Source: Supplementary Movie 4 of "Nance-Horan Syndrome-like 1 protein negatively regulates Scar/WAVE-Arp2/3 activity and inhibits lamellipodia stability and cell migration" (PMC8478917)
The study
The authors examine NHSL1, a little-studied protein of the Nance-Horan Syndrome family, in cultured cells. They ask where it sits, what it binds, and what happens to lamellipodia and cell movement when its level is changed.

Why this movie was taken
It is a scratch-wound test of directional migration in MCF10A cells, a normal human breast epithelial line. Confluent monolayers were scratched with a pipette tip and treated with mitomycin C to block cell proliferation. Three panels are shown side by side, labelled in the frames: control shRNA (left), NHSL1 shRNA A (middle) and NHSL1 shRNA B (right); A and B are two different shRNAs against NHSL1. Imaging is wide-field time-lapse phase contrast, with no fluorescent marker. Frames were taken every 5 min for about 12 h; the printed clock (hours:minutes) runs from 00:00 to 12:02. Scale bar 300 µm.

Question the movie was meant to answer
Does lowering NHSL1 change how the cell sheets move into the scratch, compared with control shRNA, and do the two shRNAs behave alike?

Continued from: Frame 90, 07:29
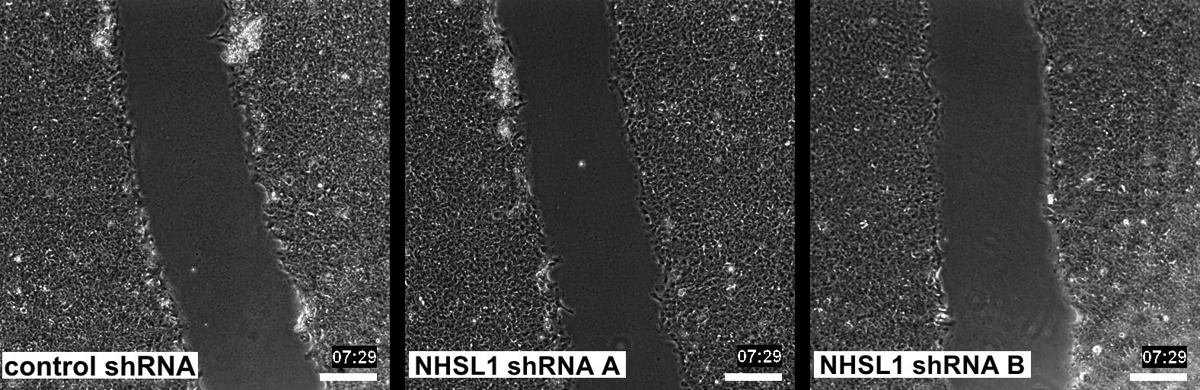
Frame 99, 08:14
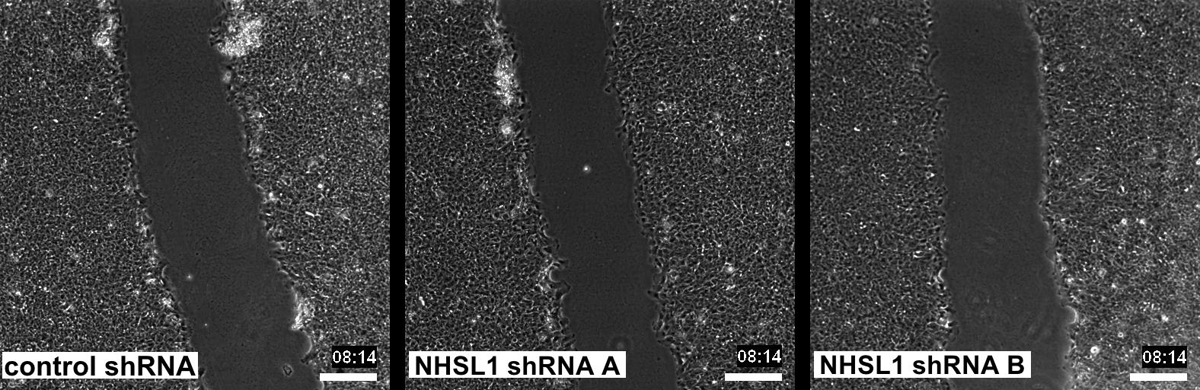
The sheets continue to close at a steady, slightly rising pace. In 45 minutes the gaps narrow by about 23 µm in control, 32 µm in shRNA A and 27 µm in shRNA B, or 11–16 µm per margin. Control has lost about 24% of its original width, shRNA A 36% and shRNA B 29%, so shRNA A is now well separated and shRNA B moderately ahead. In shRNA A, front cells with thin, fan-shaped outlines reach into the gap on either side of a rounded bay. In shRNA B, rounded bodies deeper in the sheet shift under 10 µm, so the front outpaces the rows behind.

The bright body behind the shRNA B point shrinks by 07:44, lies as a thinner, elongated shape along the edge by 07:54–07:59, and is hardly distinguishable by 08:14. A rounded cell flattening back into the sheet would fit, which weakens the dying-cell reading, though breakdown or detachment remains possible.

Farther along that margin, cells on both sides advance past a lagging stretch, leaving a rounded bay of bare substrate nearly 100 µm across, rimmed by a bright crescent. Its smooth rim would fit tension along the edge, perhaps an actin cable, but debris or damaged substrate holding cells back could do the same.

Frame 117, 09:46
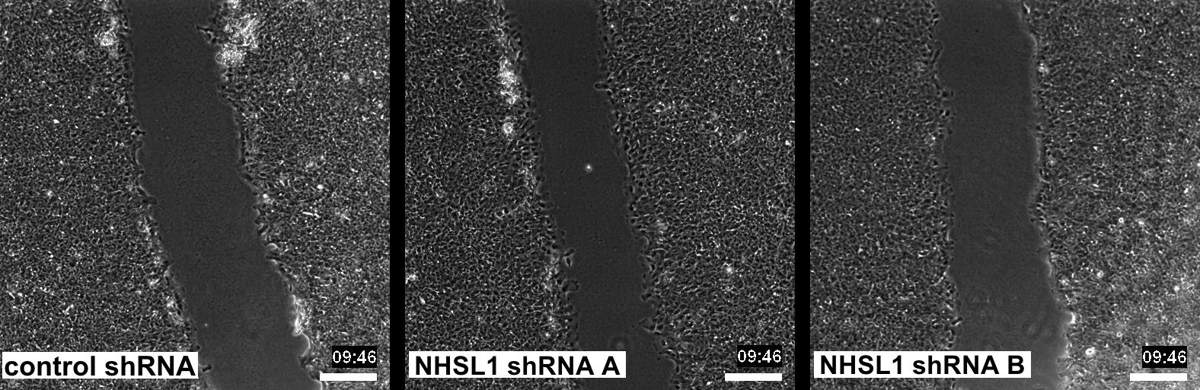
The sheets are at their fastest so far. In 92 minutes the gaps narrow by about 52 µm in control, 89 µm in shRNA A and 64 µm in shRNA B, or roughly 26, 45 and 32 µm per margin. The gaps now measure about 500, 400 and 475 µm, so shRNA A is clearly ahead of control and shRNA B modestly so. The two shRNAs agree in direction but not in size, and each panel is one field.

The layers move as connected sheets, with motion fading with depth. In shRNA B, cells that began about 75 µm behind the cut move some 27 µm toward the gap, those at 150–220 µm about 17 µm and those near 300–370 µm about 9 µm; control gives about 16, 9 and 3 µm. Both sides move inward, so this is not drift. Such a gradient stretches the tissue behind the front and fits front cells pulling followers through junctions, although followers' own crawling could contribute. In shRNA A, thin spread cells and single elongated cells project about 50 µm from the margin.

The crescent-rimmed bay in shRNA B becomes narrower and its rim moves slightly forward as cells close in from its sides. In control, a loose body drifts off the margin near the clump between about 08:34 and 08:54 and is gone by 09:16.

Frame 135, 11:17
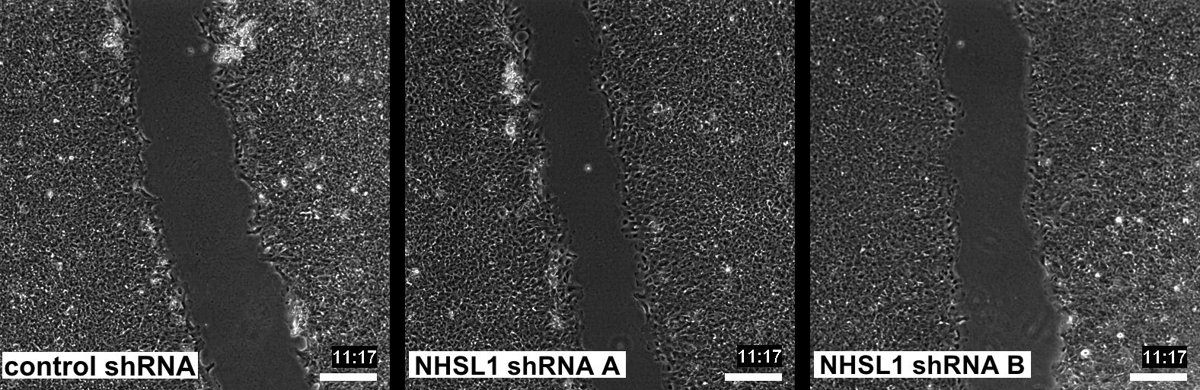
The sheets keep advancing as connected layers. In 91 minutes the gaps narrow by about 54 µm in control and 65 µm in each knockdown, some 27–33 µm per margin. In shRNA B, cells that began about 75 µm behind the cut move about 26 µm toward the gap and those near 300–370 µm about 10 µm; control rows at the same depths move about 17 and 4 µm. Followers are again coupled to the front, though their own crawling could contribute. The crescent-rimmed bay in shRNA B shrinks and its rim breaks up, so neighbouring cells are probably filling it.

The gaps are now roughly 325–350 µm in shRNA A, 400–430 µm in shRNA B and 455–480 µm in control. This strengthens the case for faster closure without NHSL1, as expected if NHSL1 restrains protrusion, but one field per condition and uneven margins leave it unproven.

In shRNA B, a rounded body comes off the margin by about 09:56 and crosses most of the gap, averaging nearly 300 µm per hour and faster in bursts. That is too fast for these epithelial cells to crawl, so it is probably a loose cell drifting in the medium. Similar bodies leave the control clump by 11:17.

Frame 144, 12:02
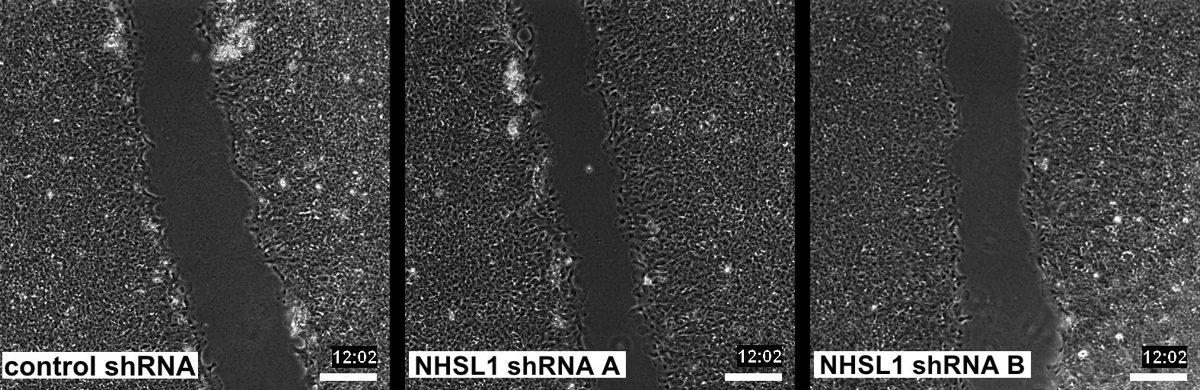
The sheets are still closing at full pace when the movie ends. In 45 minutes the gaps narrow by about 26 µm in control and 34 µm in each knockdown, or 13–17 µm per margin, with no sign of slowing. In shRNA B, followers still move toward the gap, about 12 µm near the front and about 5 µm some 300 µm deeper.

After 12 hours no gap has closed. They measure roughly 290–355 µm in shRNA A, 365–425 µm in shRNA B and 430–480 µm in control, so the two shRNAs agree in direction and shRNA A shows the larger effect. That would fit NHSL1 restraining Scar/WAVE–Arp2/3-driven protrusion, so that its loss lets front cells advance further. Some front cells are visibly flattened or drawn out, but lamellipodia cannot be told apart from thin cell bodies, and one uneven field per condition cannot prove it.

The loose shRNA B body slows and reaches the far margin, while one beside the control clump drifts out and back, supporting passive drift. By 11:57 a bright body appears at the shRNA A edge, and small ones brighten in the shRNA B sheet. These are probably rounding or dying cells, with no clear link to NHSL1.

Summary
Confluent MCF10A sheets close a scratch by protrusion and crawling at the free edge, with cell–cell junctions probably passing pull to the rows behind. Mitomycin C limits any contribution from division.

From gaps of about 740–750 µm, all three sheets advance without a pause, slowly at first and then faster. Over the first two hours the gaps narrow by about 15 µm per hour in control and shRNA B and 24 µm per hour in shRNA A; over the last three, by about 34 (control), 41 (B) and 46 (A). Early creep was easily missed between neighbouring moments. Margins become scalloped by 03:07, with leading groups beside smooth-rimmed lagging bays, most clearly in shRNA B. Rows behind the front follow in every sheet, by less with depth, from the first hours.

No gap closed by 12:02. Control had narrowed by about 40%, shRNA A by about 60% and shRNA B by about 50%. Thin, spread or drawn-out front cells appear late, but lamellipodia could not be isolated, so the molecular steps are inferred.

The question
Partly answered. Both NHSL1-depleted sheets advanced further than control from equal starting gaps, and the two shRNAs agreed in direction, shRNA A more strongly. shRNA A was ahead by 03:07 (about 11% of its width lost against 7% in control). shRNA B was level with control until about then and visibly ahead by 06:58. At 12:02 the gaps were about 290–355 µm in shRNA A, 365–425 µm in shRNA B and 430–480 µm in control. Some stretches of shRNA B still overlapped control.

This supports NHSL1 restraining sheet advance, and in other work NHSL1 depletion made single MCF10A cells migrate more persistently (PMC10272187). The effect depends on context: losing the related nhsl1b slows mesodermal cells in zebrafish embryos (PMC11871229). One field per condition, no measure of knockdown and unresolved lamellipodia leave size, significance and mechanism open.

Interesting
First, the knockdowns separate at different times. shRNA A gains on control within the first few hours and shRNA B only later, so the movie does not show that NHSL1 limits only sustained migration. Different knockdown strength could explain it. Confidence is moderate in the timing, low in its cause; test with gap area over time in replicate wounds, protein levels and NHSL1 re-expression.

Second, the tissue behind the front stretches. By 12:02 the distance between cells that began about 75 and 330 µm behind the cut had grown by about 30% in control, 35% in shRNA B and 45% in shRNA A. Cell spreading, elongation or rearrangement could thus supply much of the advance without division. Confidence in the stretch is moderate; which process supplies it is open. Test with labelled membranes and nuclei, measuring cell area, shape, density and neighbour exchange.

Third, followers in shRNA B move furthest. Rows 300–370 µm back advanced about 55 µm per side, against about 30 µm in shRNA A and 18 µm in control. Pull may spread further, or rear cells may crawl more; in other epithelia, followers also pull on future leaders (PMC6110746). As the two shRNAs differ, a link to NHSL1 is uncertain. Test with velocity mapping and traction microscopy, plus laser ablation of leaders.

